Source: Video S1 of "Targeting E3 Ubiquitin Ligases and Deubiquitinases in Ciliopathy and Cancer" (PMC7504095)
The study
A review of enzymes that add ubiquitin to proteins (E3 ligases) or remove it (deubiquitinases), and their roles in cilia, ciliopathy and cancer. It includes some original zebrafish data on Kctd17, a component of the E3 ligase complex CRL3-KCTD17, whose substrate is the centriolar protein trichoplein (TCHP).

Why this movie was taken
It accompanies the still images of living zebrafish at 3 days post-fertilization, in which the authors examine the heart. Two fish are shown side by side, labelled in red: control (wild type) on the left, kctd17 KO (knockout) on the right. The picture looks like ordinary transmitted-light colour video; no fluorescent marker is mentioned, so colours are natural. The viewing side (dorsal or ventral), frame interval and playback speed are not stated. There is no printed clock or scale bar.

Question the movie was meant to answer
How do the heart's position and left-right arrangement in the living knockout fish compare with those in the control?

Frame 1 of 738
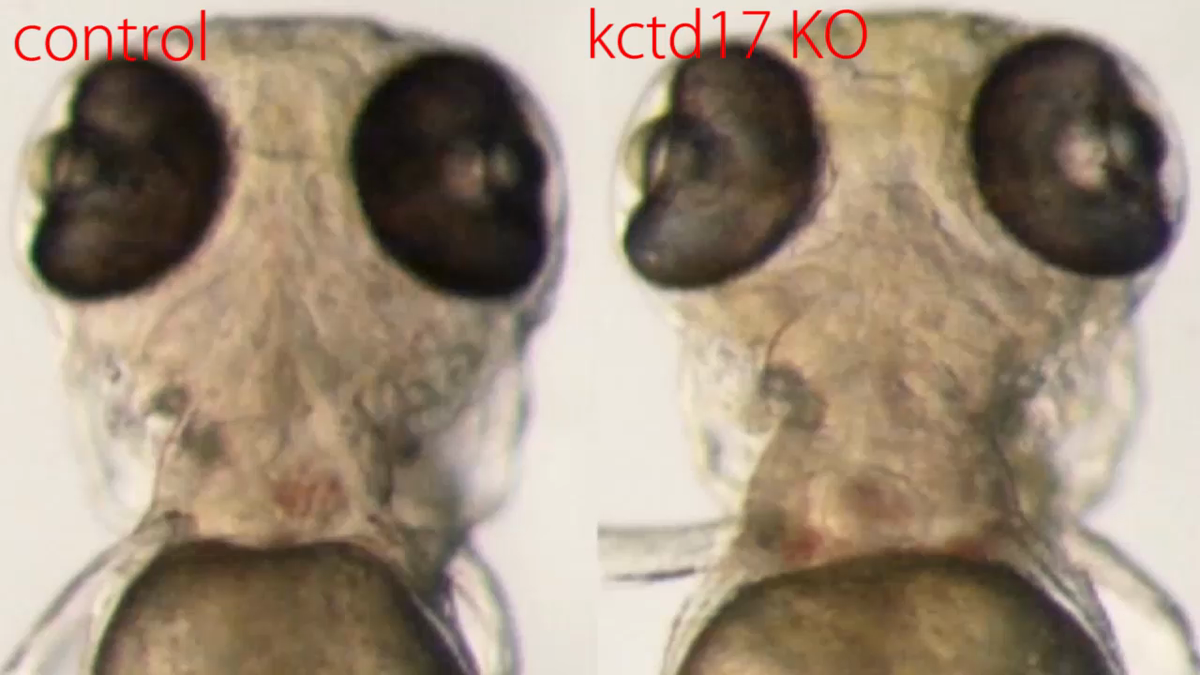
Each 3-day larva has a two-chambered heart lying under the throat just ahead of the yolk; blood enters the atrium from veins crossing the yolk, passes to the ventricle and leaves toward the gill arches. In other zebrafish work, motile cilia in Kupffer's vesicle drive a leftward flow that activates Nodal signalling on the left. The heart tube then jogs left and loops, leaving the ventricle to the right of the atrium. CRL3-KCTD17 marks trichoplein for destruction, lifting a brake on cilium assembly, so losing Kctd17 could impair cilia and disturb this asymmetry. The movie tests the outcome days after that decision was made.

Both larvae have formed paired, pigmented eyes, a head and a large yolk, so the knockout has no gross failure of head patterning here. Haemoglobin-bearing red cells mark where blood collects: in the control, mainly one patch close to the midline ahead of the yolk; in the knockout, a central patch plus pools at the yolk margin on both sides, stronger on one. These are probably heart chambers and inflow veins. The throat-side heart suggests a ventral view, which would put the fish's left on the viewer's right, but one frame cannot identify atrium, ventricle or reversal; beating order should help.

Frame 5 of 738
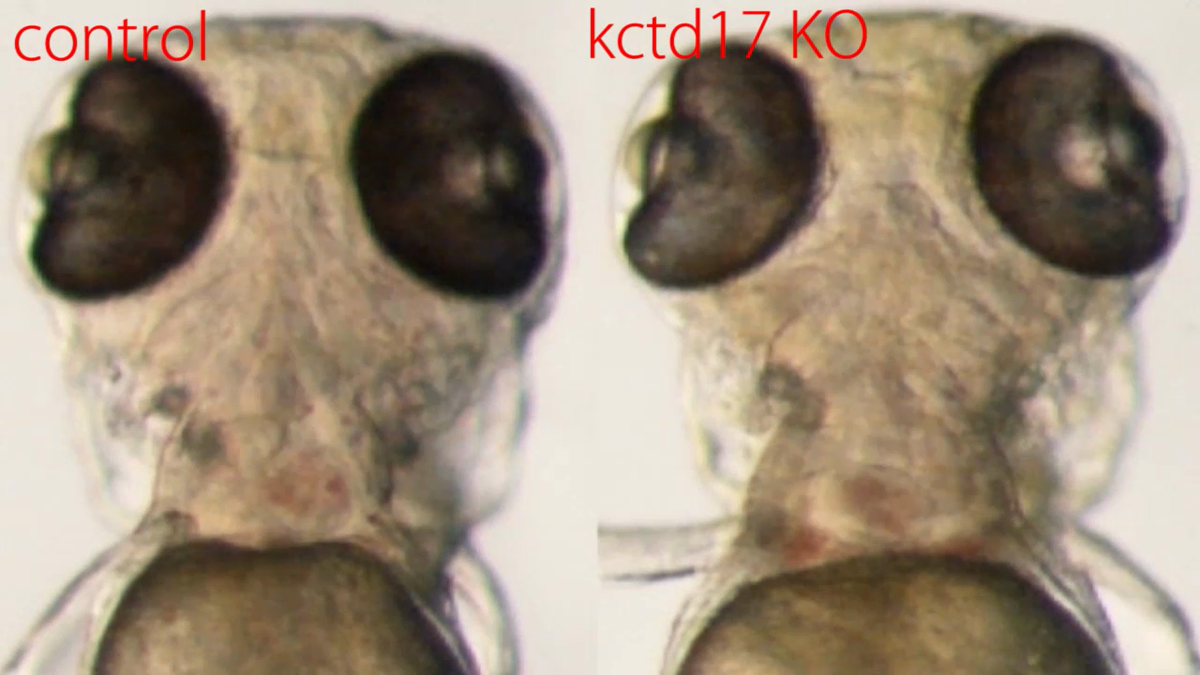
Both hearts are moving blood, most clearly the control. There the compact, streaked pool of red cells spreads toward the midline and then resolves into a larger pool and a smaller, dense one beside it, all within a few frames. Growth or looping could not rearrange blood this fast, so this is part of a heartbeat: cardiomyocytes shorten or relax together and red cells shift within or between chambers. The two pools could be atrium and ventricle, or two parts of one chamber; the sequence is too short to tell filling from ejection.

In the knockout, the central pool becomes broader and more distinct inside a pale oval outline, probably a chamber wall, which suggests filling. The pools at the yolk margin stay in place, which fits inflow veins, though the stronger one could still be part of the atrium. Contractility therefore seems to survive loss of Kctd17, but chamber order, and so left-right arrangement, remains unresolved.

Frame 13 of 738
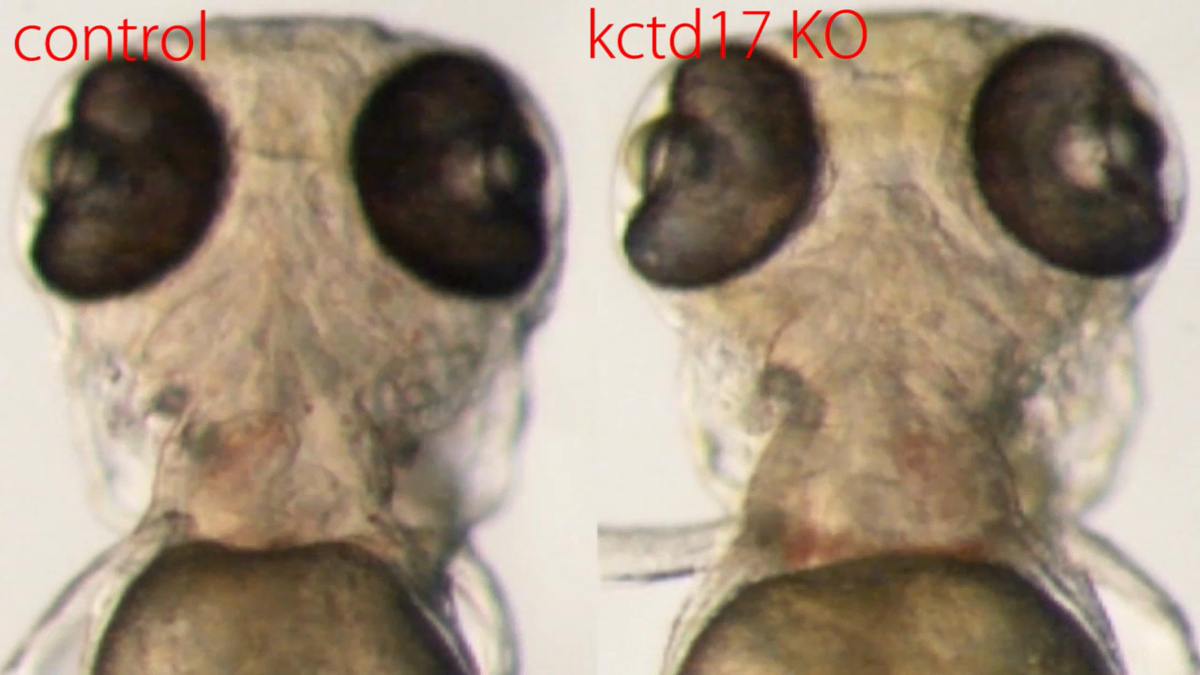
Each heart passes blood from a chamber near the yolk to one nearer the head, probably atrial contraction filling the ventricle, and the two fish send it to opposite sides. In the control, red cells leave the pool just off the midline and appear within about three frames in a headward chamber across the midline, where they remain. Both pools in the previous frame therefore probably lay within the atrium. In the knockout, the central pool inside the pale oval empties as blood appears farther headward on the side opposite the control's ventricle; the yolk-margin pools persist, supporting inflow veins.

If both fish are seen ventrally, the control has the usual ventricle to the right of its atrium, while the knockout's ventricle lies to its left, suggesting reversed looping. The two chambers lie nearly as far apart sideways in the knockout as in the control, about a tenth of the head's width in each, so the knockout heart looks like a near mirror image, and its sideways spread gives no sign that looping stopped short. A reversal would fit disturbed ciliary left-right signalling, but one fish and part of one beat cannot establish cause.

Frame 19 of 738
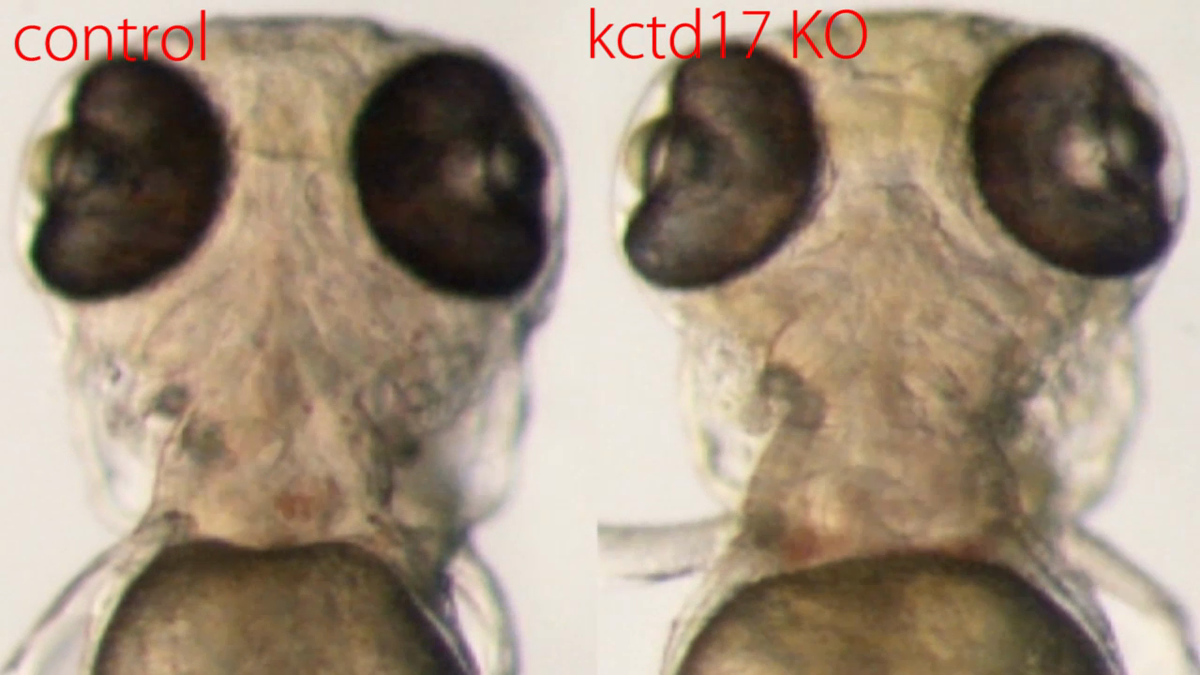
Both ventricles now empty, probably in systole, while the control's atrium refills for the next beat. In the control, red cells fade from the headward chamber as a pool forms near the yolk across the midline, then becomes compact and dense. Emptying and refilling overlap, as expected when the atrium relaxes during ventricular contraction and draws in venous blood. As each ventricle clears, a narrow reddish streak appears at the throat midline just headward of it, plain in the control and fainter in the knockout, probably blood ejected into the outflow tract.

In the knockout, the headward pool becomes diffuse and then disappears, supporting its identity as the ventricle. Its atrial refilling is less clear: blood persists at the yolk margin on the side opposite the ventricle, with only a slight reddish extension headward. The stronger marginal pool may therefore include inflow or atrium. With outflow toward the midline from opposite sides, this return phase strengthens the case for a mirror-image arrangement with working contraction and relaxation, though chamber walls and repeat beats are still needed.

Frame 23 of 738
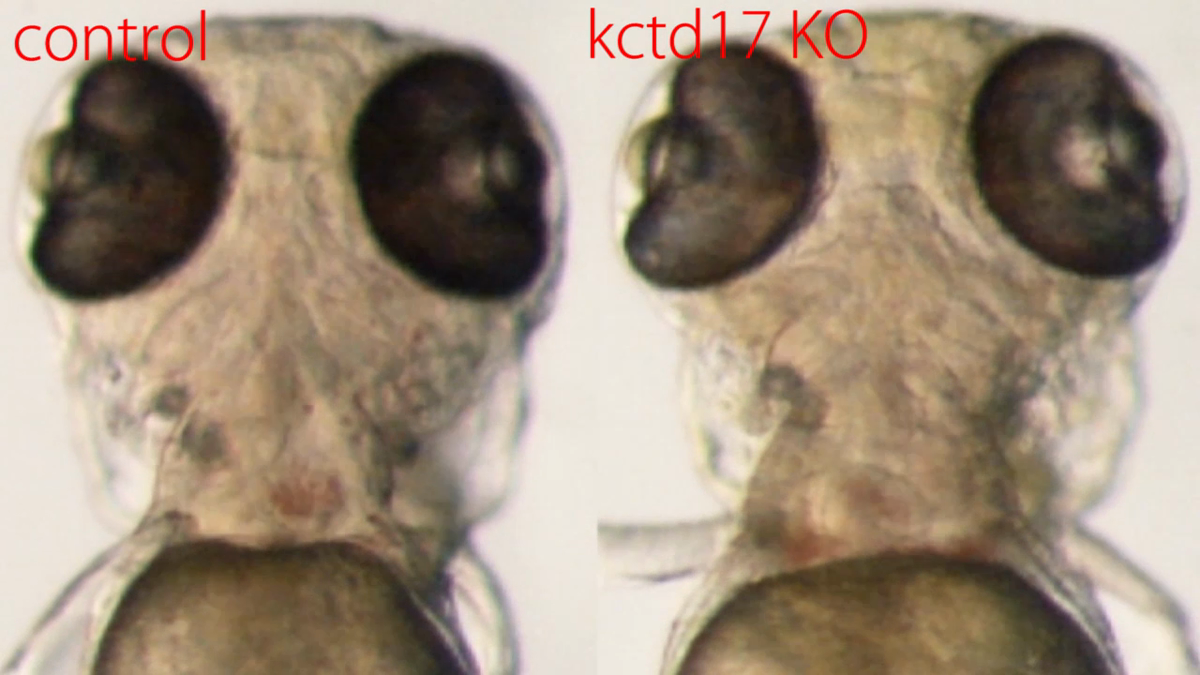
Both atria are now in late filling, and the knockout's refill, which was unclear before, has become visible. In the control, relaxed atrial muscle takes in more venous blood: the compact pool near the yolk becomes broader and streaked, while the ventricle across the midline still holds no clear red pool. In the knockout, almost nothing changes at first, then red cells reappear near the midline inside the pale oval, where they were before the last transfer. This return supports a repeating cardiac cycle and marks the oval as a chamber, probably the atrium.

The yolk-margin pools remain as the oval fills, so they are more likely veins or sinus venosus supplying it. Alternatively, the stronger pool is atrium and the oval is already part of the ventricle. Both readings place the knockout's inflow and outflow chambers opposite to the control's, but the next ejection must show where the oval's blood goes.

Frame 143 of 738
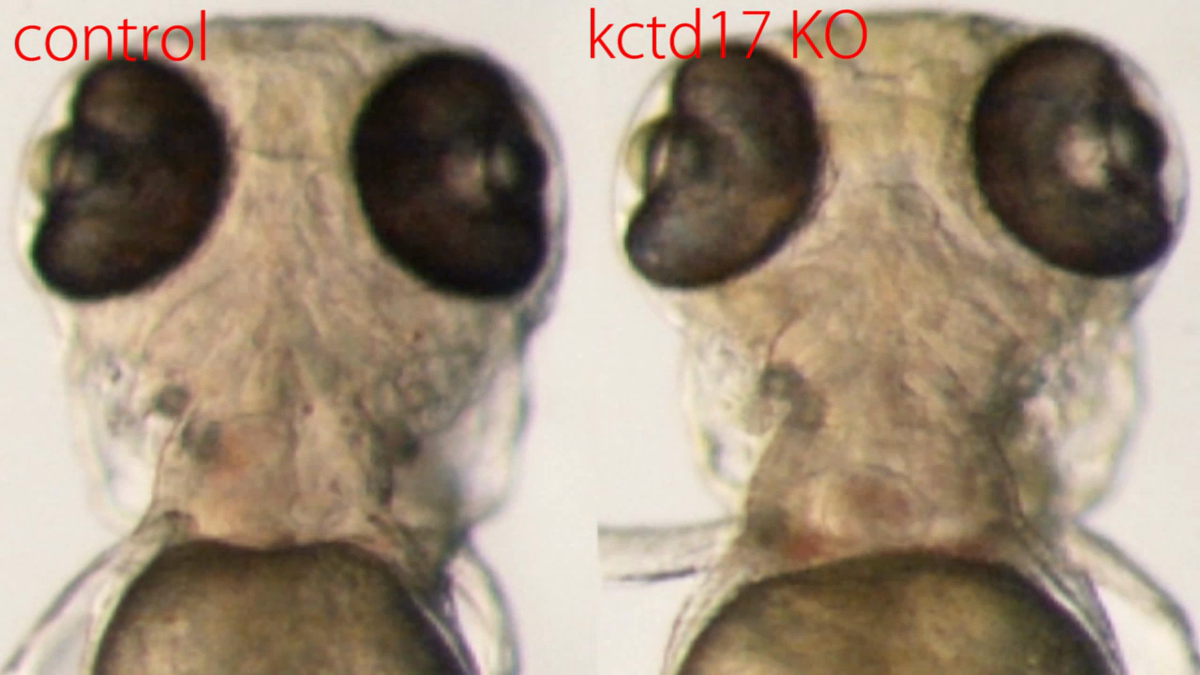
Both hearts are repeating the same beat, each through its own loop, which makes the opposite sidedness a stable feature of anatomy and not a quirk of one contraction. In the knockout, the filled oval flattens and empties within a few frames, and red cells then appear headward on the side opposite the control's ventricle, fade, and return to the oval. This answers the earlier question of where the oval's blood goes and strengthens its identity as atrium, while the steady yolk-margin pools still fit inflow veins.

The control again sends blood across the midline the usual way. Both fish keep a regular rhythm, about 22 frames per beat in the control and 23 to 24 in the knockout, so pacemaking and conduction probably remain intact without Kctd17, provided the two clips share a frame rate. The knockout, at first in step with the control, now trails it by about five frames. Its oval also refills later after transfer than the control atrium, perhaps because of altered filling or chamber orientation. Overall, this supports reversed looping in a functional heart; a ciliary origin remains inferred.

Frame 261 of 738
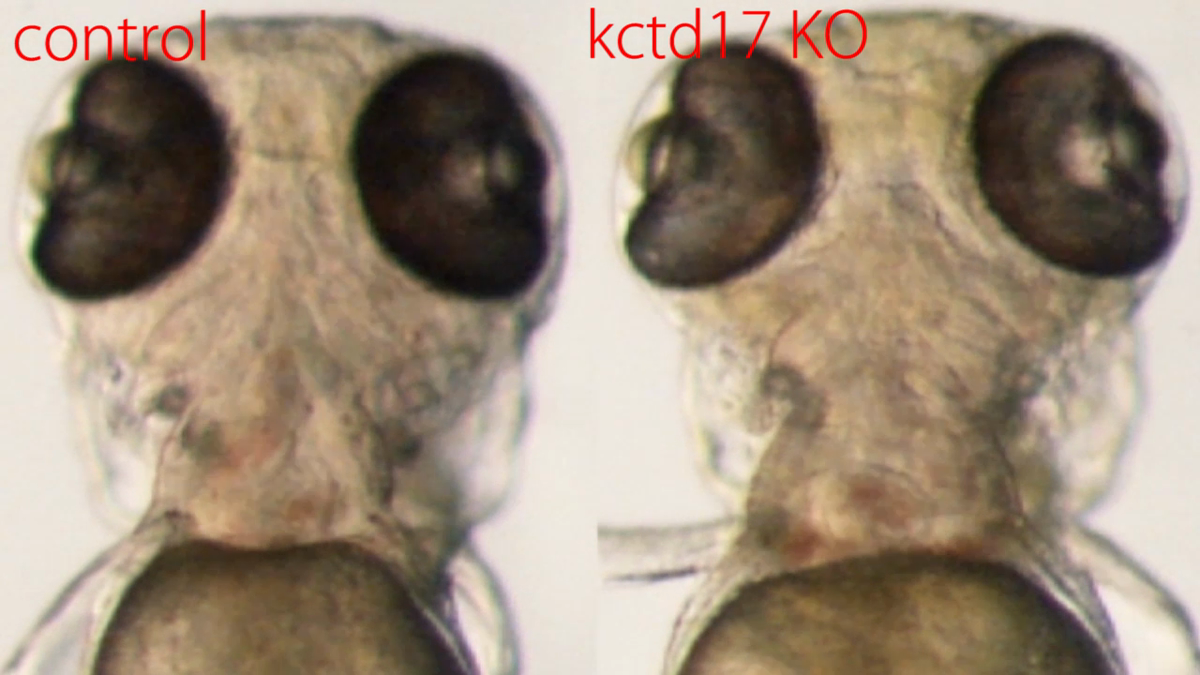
Neither heart has changed its arrangement over further beats, but their rhythms have separated: the knockout's slightly longer cycle has let it fall nearly half a beat behind, so its oval is full while the control's ventricle is emptying. Each heart is therefore paced on its own. In the knockout, the full oval flattens, red cells appear in the headward chamber across the midline, that chamber fades, and the oval refills. The control runs the opposite way, and its ventricular pool narrows into a streak slanting toward the throat midline as its atrium begins refilling, which looks like systole. The knockout's headward pool also slants toward the midline before fading, so both ventricles probably eject toward the midline outflow tract from opposite sides.

The knockout oval still refills only after its ventricle has largely cleared, so this delay is a steady trait, perhaps from the altered chamber geometry. Viewing one fish from the back would also mirror its heart, but both show the same throat and yolk surfaces, so reversed looping remains likelier.

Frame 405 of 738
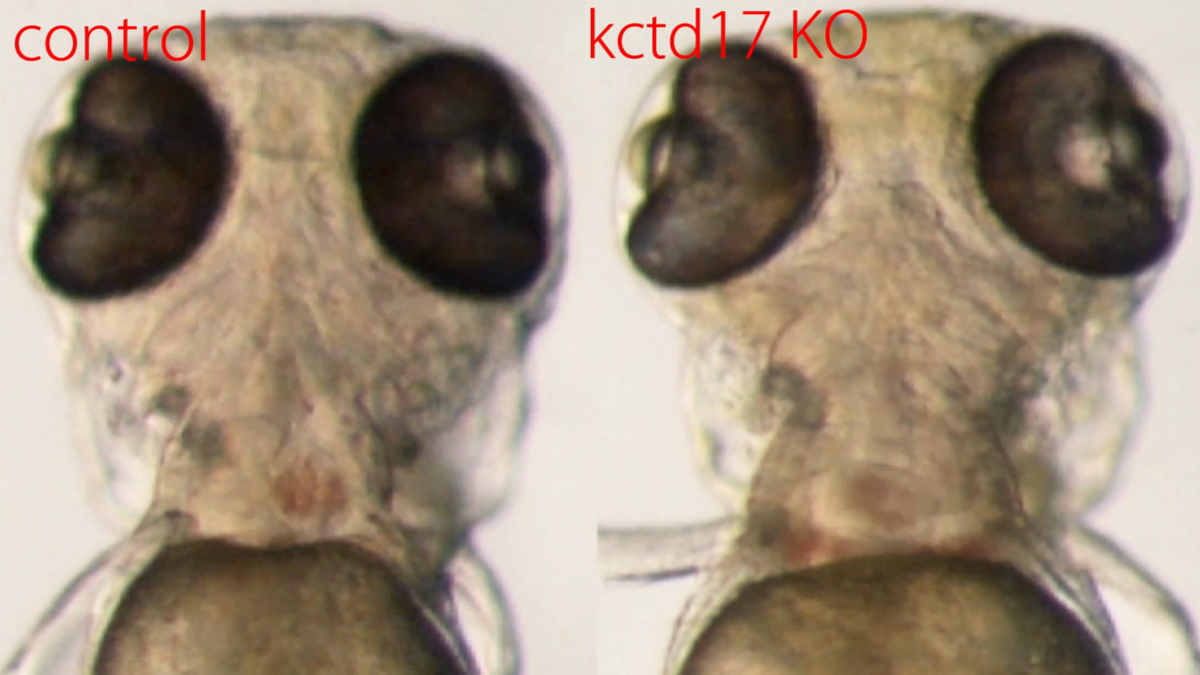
Both hearts keep their opposite arrangement and rhythm: after many more beats, the control's atrium and the knockout's oval are full again, with a cycle averaging about 22 frames in the control and 23 in the knockout.

The knockout's atrioventricular canal probably prevents major backflow. As the oval contracts, its compact pool spreads toward the headward chamber, which then fills on the side opposite the control's ventricle. That chamber clears while the oval is still pale, and dense blood returns to the oval only several frames later. Large-scale leakage should have reddened the oval as the ventricle emptied, so the late refill more likely comes from the veins, although small leaks would be invisible here. In other zebrafish work, backflow is pronounced on days two and three, before leaflets form, and valve tissue is only folding inward at 72 hours (PMC2773122), so some leakage would be normal at this age. The control's atrium again refills sooner after its ventricle fills.

Neither larva has an obviously swollen pericardial sac, a common sign of poor cardiac output in zebrafish. Reversed looping therefore seems compatible with effective pumping at this stage.

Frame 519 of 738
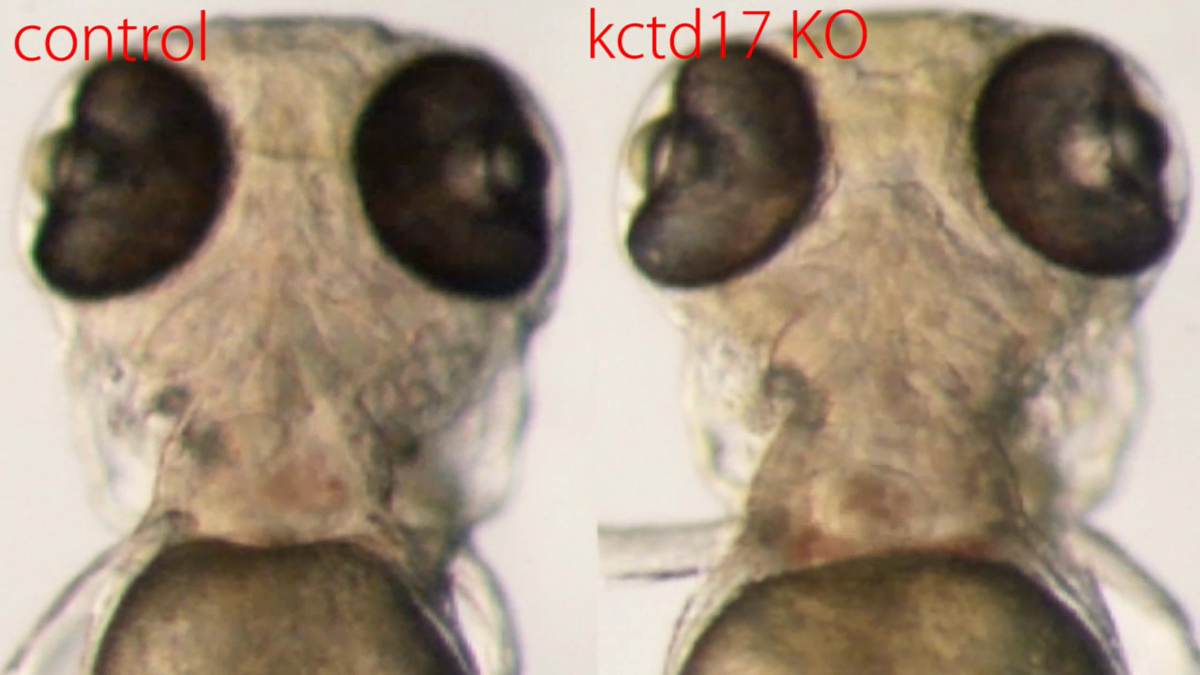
Neither heart has changed its sidedness, and the order of contraction looks intact in both. In each fish the atrium empties quickly, within about three to six frames, with the knockout's oval blurring as its blood crosses to the headward chamber on the side opposite the control's ventricle. The ventricle holds visible blood for several frames before it clears, about 11 frames from filling to emptying in both fish. In other zebrafish work, a conduction delay between atrium and ventricle is present from 36 hours (PMC8558220), giving the ventricle time to fill before it contracts. The matching pause here suggests that this delay survives reversed looping and loss of Kctd17, although no electrical signal is recorded.

The two ventricles fill together near frame 500, because the control has by now gained a whole beat on the knockout. From that shared start, the control is already beginning its next atrial emptying while the knockout's oval has only just regained a dense pool. The knockout's late refill therefore recurs, but it averages only about three frames. A thin layer of incoming blood, too pale to see, could exaggerate it, so impaired filling is not established.

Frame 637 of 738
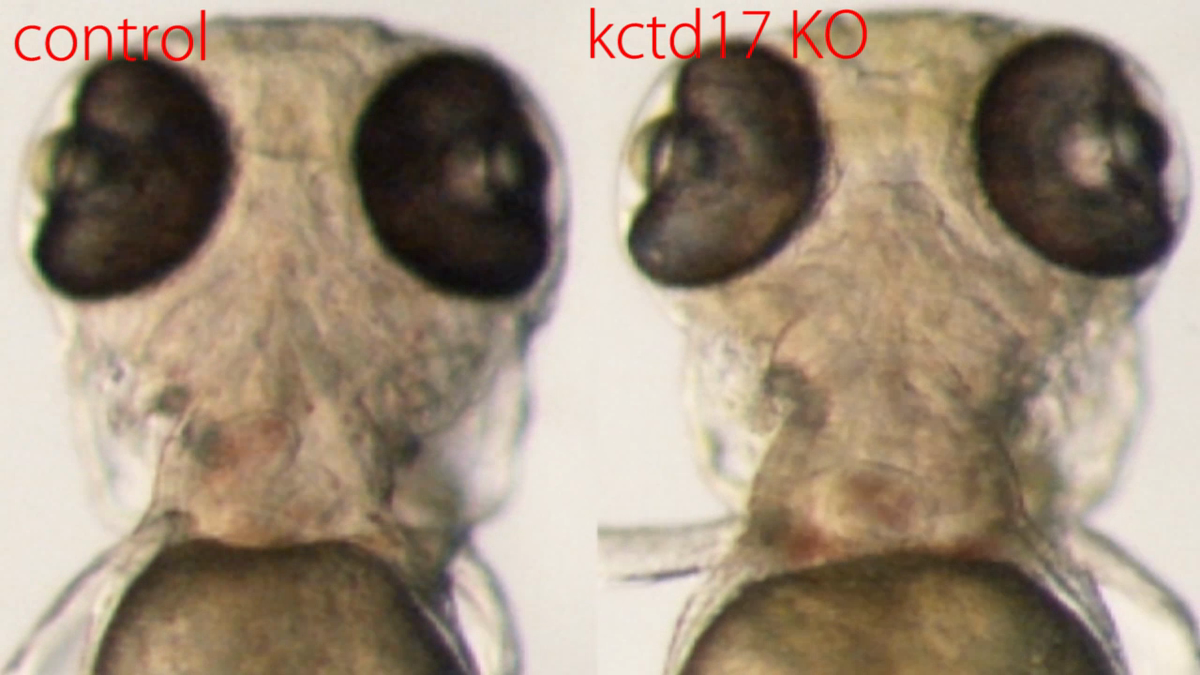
Both hearts keep their opposite sidedness to this late point while their rhythms go on slipping past each other. The control's ventricle is full while the knockout's oval is about to empty, some six frames behind. Averaged over all beats so far, the control repeats about every 22.3 frames and the knockout about every 23.3. That could mean a pacemaker about 5% slower in the knockout, but ordinary variation between larvae or different camera rates for the two clips could also explain it. A seemingly prolonged red ventricle in the knockout just after frame 600 is a single repeated image, not a missed beat, and the rhythm resumes on schedule.

Timed within each fish, the atrium is half refilled about 10 frames after ventricular filling in the control and 13 in the knockout, so the delay persists.

As the control's ventricle clears, a reddish streak appears at the throat midline, probably blood in the outflow tract. The knockout shows a fainter trace headward of its emptying ventricle, consistent with ejection through a reversed loop.

